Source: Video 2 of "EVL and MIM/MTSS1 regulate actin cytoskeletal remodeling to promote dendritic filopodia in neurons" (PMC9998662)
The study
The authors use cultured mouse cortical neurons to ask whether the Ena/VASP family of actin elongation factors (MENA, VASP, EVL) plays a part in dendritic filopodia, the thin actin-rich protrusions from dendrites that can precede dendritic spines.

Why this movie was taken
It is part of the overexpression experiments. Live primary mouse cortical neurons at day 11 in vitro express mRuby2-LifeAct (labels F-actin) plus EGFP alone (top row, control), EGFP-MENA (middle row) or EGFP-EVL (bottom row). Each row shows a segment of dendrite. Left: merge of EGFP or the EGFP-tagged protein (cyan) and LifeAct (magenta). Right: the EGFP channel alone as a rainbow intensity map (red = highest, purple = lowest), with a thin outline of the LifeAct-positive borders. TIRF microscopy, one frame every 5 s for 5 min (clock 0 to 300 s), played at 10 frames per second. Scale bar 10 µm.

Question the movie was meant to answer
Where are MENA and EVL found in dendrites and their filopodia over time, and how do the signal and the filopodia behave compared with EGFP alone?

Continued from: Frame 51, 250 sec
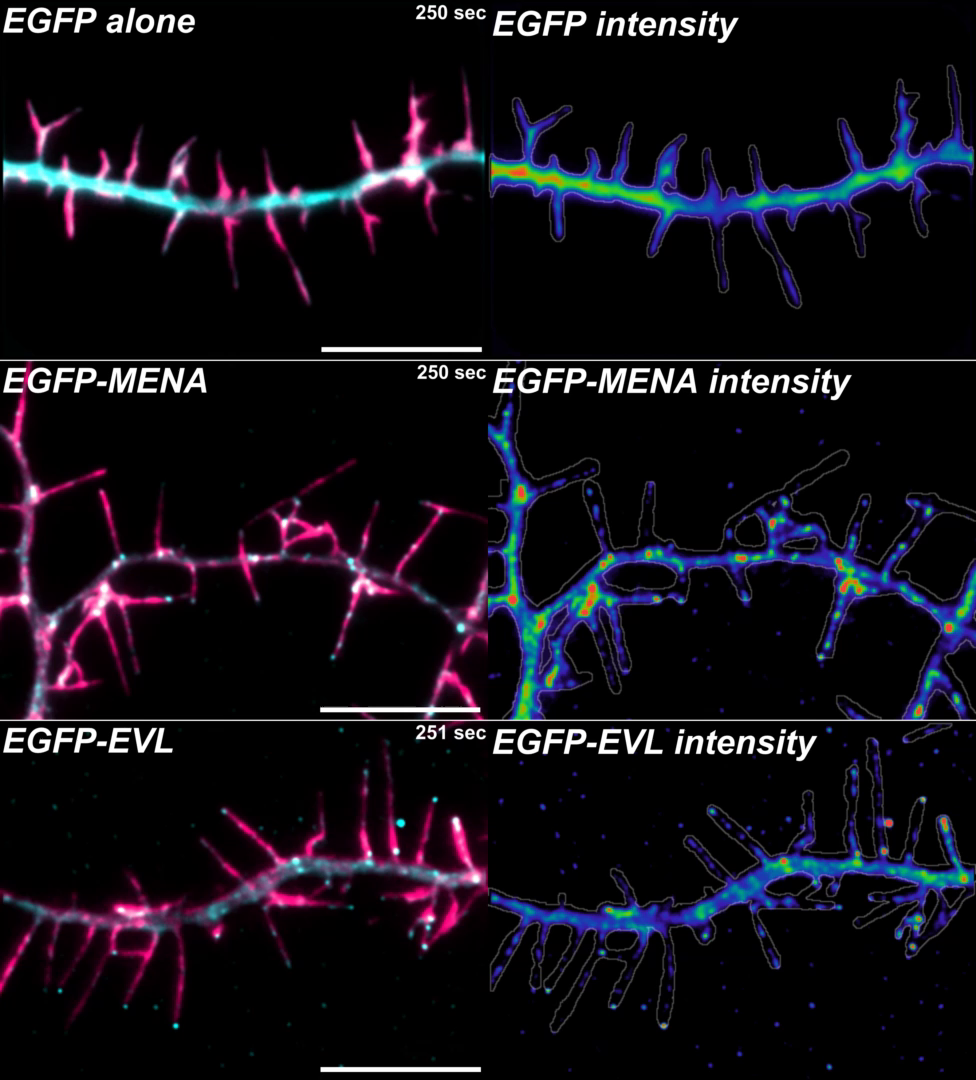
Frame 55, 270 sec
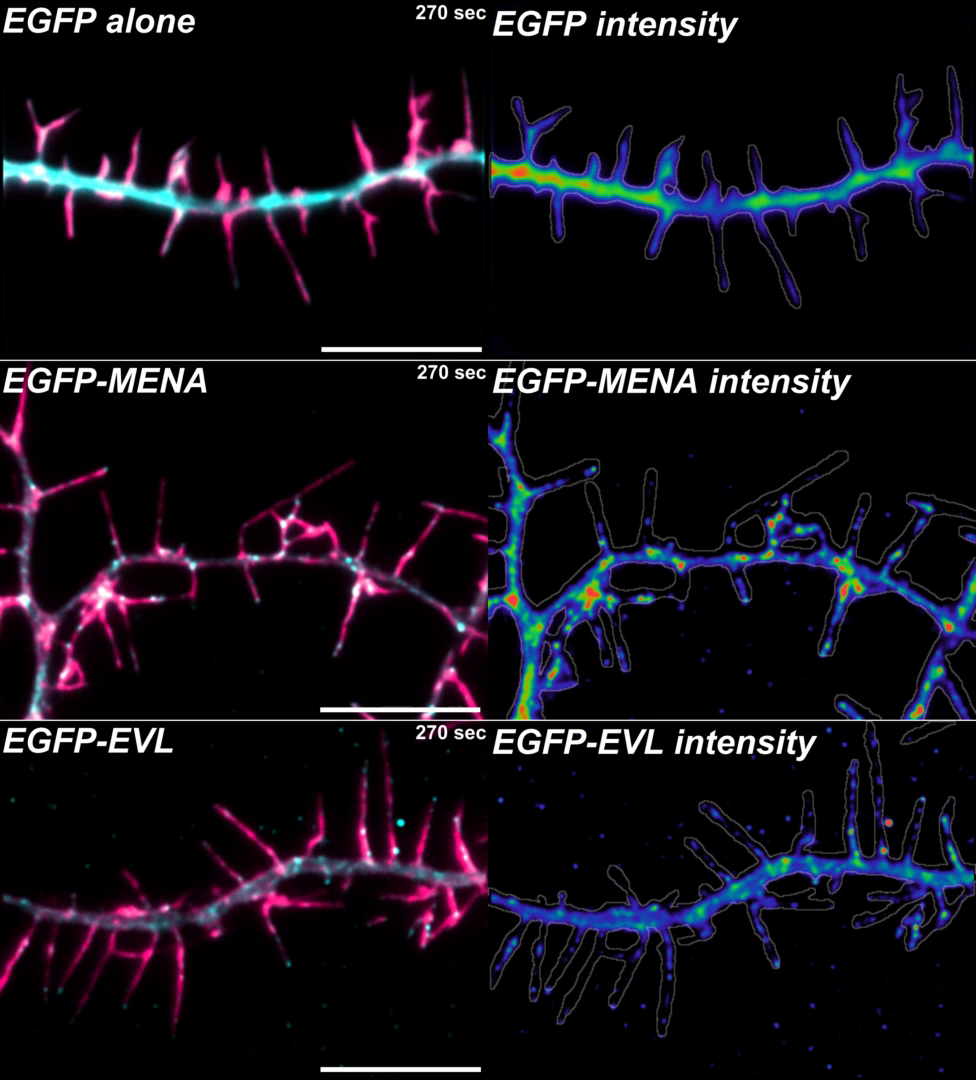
Loss of tip protein and loss of length remain uncoupled, and here two EVL filopodia lengthen as their tip EVL fades. The tall upright one that had been growing reaches about 1 µm farther by 260 s without an evident tip spot, its nearest EVL lying well behind the end. A downward one carries bright tip EVL to 255 s, then gains several tenths of a micrometre as the spot dims by 265 to 270 s. The upward-slanting tip also loses its spot by about 255 to 260 s and reaches roughly 0.5 µm farther. EVL may thus be needed only intermittently, or too few molecules may remain to see. The stout upright filopodium loses its EVL- and LifeAct-rich swelling, narrows and gains about 0.8 µm, so volume or actin probably moved out of the swelling as it slimmed. A bright speck off the dendrite persists, arguing against simple loss of focus.

In the MENA cell, the filopodium on the vertical dendrite gains tip MENA without lengthening while MENA at its base disperses. A short stub on the horizontal dendrite shows MENA at 255 s and clearer LifeAct by 265 s. The new filopodium from the hub keeps retracting, by roughly 1.5 µm and mostly after 260 s, with weak tip MENA at 255 to 260 s. The long downward one holds its length as tip MENA dims.

Control filopodia barely change.

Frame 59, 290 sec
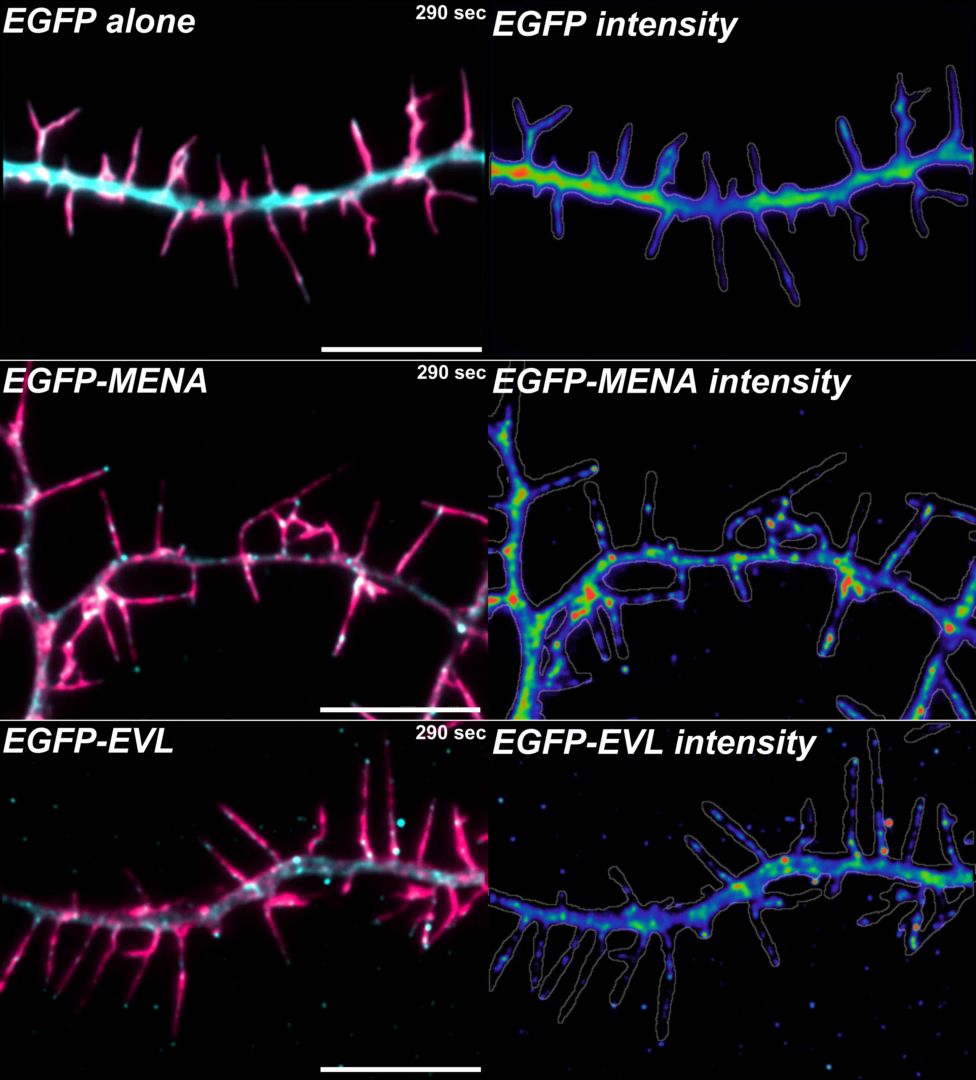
Both Ena/VASP cells continue to uncouple tip occupancy from growth, and the control also reshapes its filopodia. In the MENA cell, the filopodium on the vertical dendrite keeps a bright tip MENA spot without lengthening, and MENA concentrates about 1 µm behind the end of the long downward filopodium as its length holds. On the shortened filopodium from the hub, MENA gathers near the tip at 275 to 285 s, but retraction merely slows to a stop, without regrowth. LifeAct strengthens along the sideways link while MENA disperses there, so MENA need not stay concentrated once actin has filled the contact. A small actin loop on the left again sends a strand about 1 µm sideways, where one had lain before, perhaps by unfolding.

In the EVL cell, a second slanting filopodium about 4 µm long, faint for the last two minutes, brightens again from 275 s with EVL near its end by 285 s. Its return along the old path is probably re-entry into the TIRF field. A sideways filopodium shortens by roughly 2 µm, mostly after 280 s, without an evident tip EVL spot.

In the control, a faint side extension fills with LifeAct and dim EGFP, so such remodelling needs no added MENA or EVL.

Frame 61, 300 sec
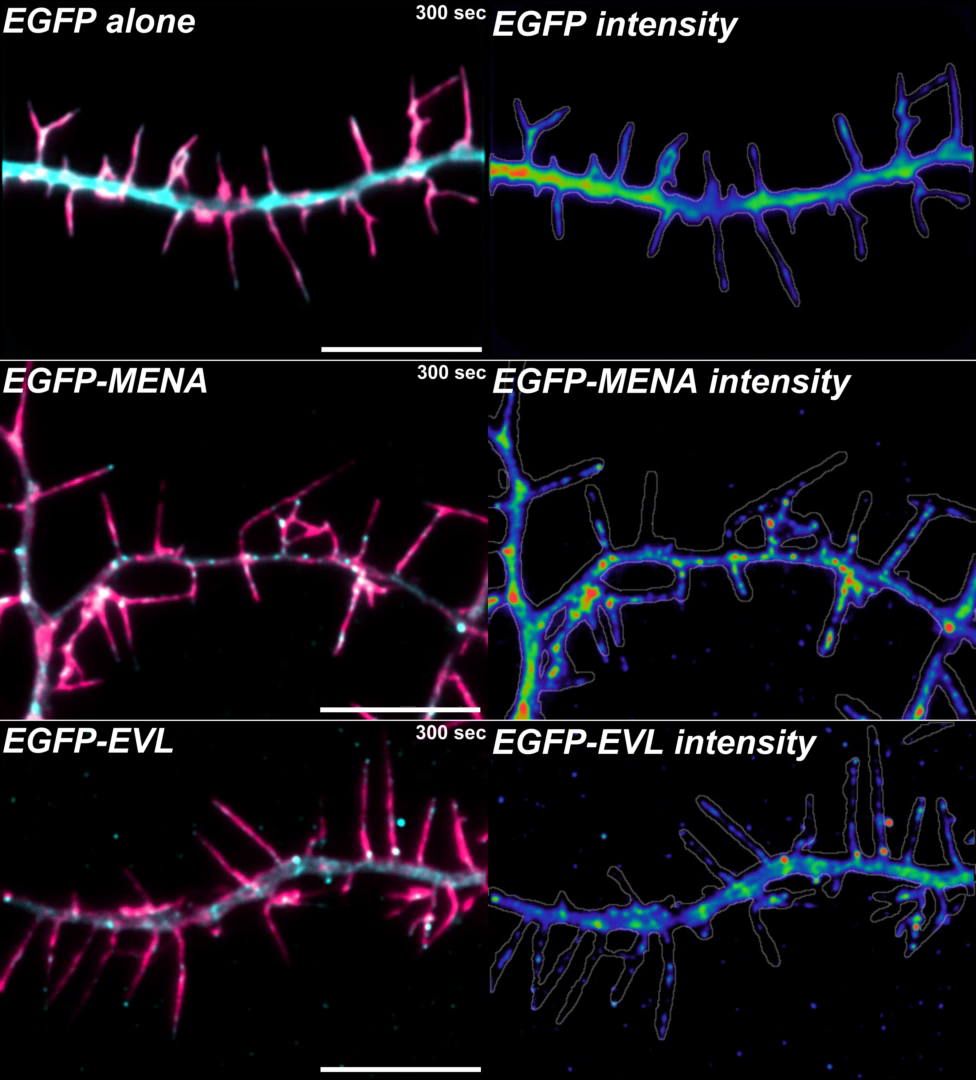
The movie ends with an actin link forming in the control. Its side extension grows roughly 1.5 µm and meets the neighbouring filopodium between 295 and 300 s, filled with LifeAct and faint EGFP. Such contacts therefore do not need overexpressed MENA or EVL, although this row is sharpening, so part of the jump may be a strand settling into focus; endogenous Ena/VASP proteins could still contribute. In the EVL cell, by contrast, the actin rung that has joined two downward filopodia throughout is almost gone by 300 s.

In the MENA cell, the punctum behind the long downward tip dims by 295 s and returns by 300 s at steady length. At that filopodium's base a short prong sprouts by 295 s with MENA on its end. The filopodium on the vertical dendrite advances by about 0.3 µm with MENA still at its tip. EVL brightens on the upward-slanting filopodium at 295 s, behind the end, then fades as its tip gains a little.

Overall, MENA and EVL form dynamic spots at tips, along filopodia and at bases, unlike EGFP's smooth filling. Tip spots sometimes accompany growth but do not predict it reliably. LifeAct patches slide toward the base in many filopodia of steady length, so a standing tip may still be assembling actin.

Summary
Dendritic filopodia are actin bundles whose length reflects tip polymerization balanced against rearward flow and disassembly. In other cells, Ena/VASP proteins bind barbed ends and keep them elongating.

All three dendrites bore many filopodia from 0 s, and most kept their length while a few remodelled. EGFP filled shaft and filopodia according to volume. MENA formed puncta along filopodia, at bases and intermittently at tips; EVL formed tip and basal spots over a more even shaft signal.

Tip MENA accompanied growth at 20 s and in a new filopodium that emerged from a MENA- and actin-rich hub by about 130 s, grew at near 5 µm/min until 190 s, and lost about 3 µm after 245 s. On the long downward filopodium it marked growth (145 to 160 s) and also shortening (60 to 70 and 195 to 215 s). EVL travelled with the end of one downward filopodium as it lengthened by about 1.6 µm (55 to 135 s), and left as that growth stopped. It came and went at standing tips, notably at 85 to 90, 150 to 155 and 220 to 230 s. One tall filopodium grew with tip EVL at 235 to 240 s and continued without a visible spot by 255 s.

A control filopodium also lengthened by about 1 µm (170 to 200 s), and another linked to its neighbour at 300 s. The control row drifts in focus, so several other apparent changes there are unreliable.

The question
The movie answers where the proteins are clearly, and how filopodia behave only partly. MENA and EVL form discrete, changing spots at tips, along filopodia and at bases, whereas EGFP fades smoothly into filopodia, except where a tip swells (180 s). MENA is patchier in the shaft and bases; EVL is more restricted to spots at tips and some bases. Tip signal sometimes travels with growth (EVL at 90 to 135 s, MENA at 145 to 190 s) but also marks static or shortening filopodia (MENA at 70 and 215 s) and can leave without collapse (EVL at 150 and 260 s). Filopodia look more active in the MENA and EVL cells, but one segment per condition, with a softer control image, cannot show that overexpression changes number, length or motility.

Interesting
1. Length may hide assembly. LifeAct patches slid toward the base at roughly 1.5 to 3 µm/min in most EVL filopodia examined, and near 5 µm/min in one MENA and one upright EVL filopodium, although most kept their length. Standing tips with EVL or MENA may therefore be polymerizing just fast enough to offset flow. I am fairly confident of the sliding and less so of the balance; the control was too smooth and defocused to compare. Speckle imaging of actin with tip EVL would test it.

2. EVL spots flicker at fixed places. The upward-slanting tip spot returned to the same point, within about 0.1 µm, for most of the first 250 s, and one downward tip did so from 25 to 275 s. The sideways spot outlasted F-actin lost behind it (160 s). These ends may be anchored, since Ena/VASP proteins also gather at focal adhesions in other cells (PMC4543927). Confidence is moderate, because specks stuck to the substrate could mimic this. A membrane marker and an adhesion marker would help.

3. Neighbouring filopodia form actin links: repeatedly made and parted in the MENA cell (parted at 180 to 210, 230 and 260 s), lasting until nearly 300 s in the EVL cell, and new in the control at 300 s. Dendritic filopodia of cultured hippocampal neurons form transient contacts bearing cadherin components (PMC3788765), so adhesion is plausible, but crossing protrusions could look similar. Volume imaging with membrane and cadherin markers would distinguish these.

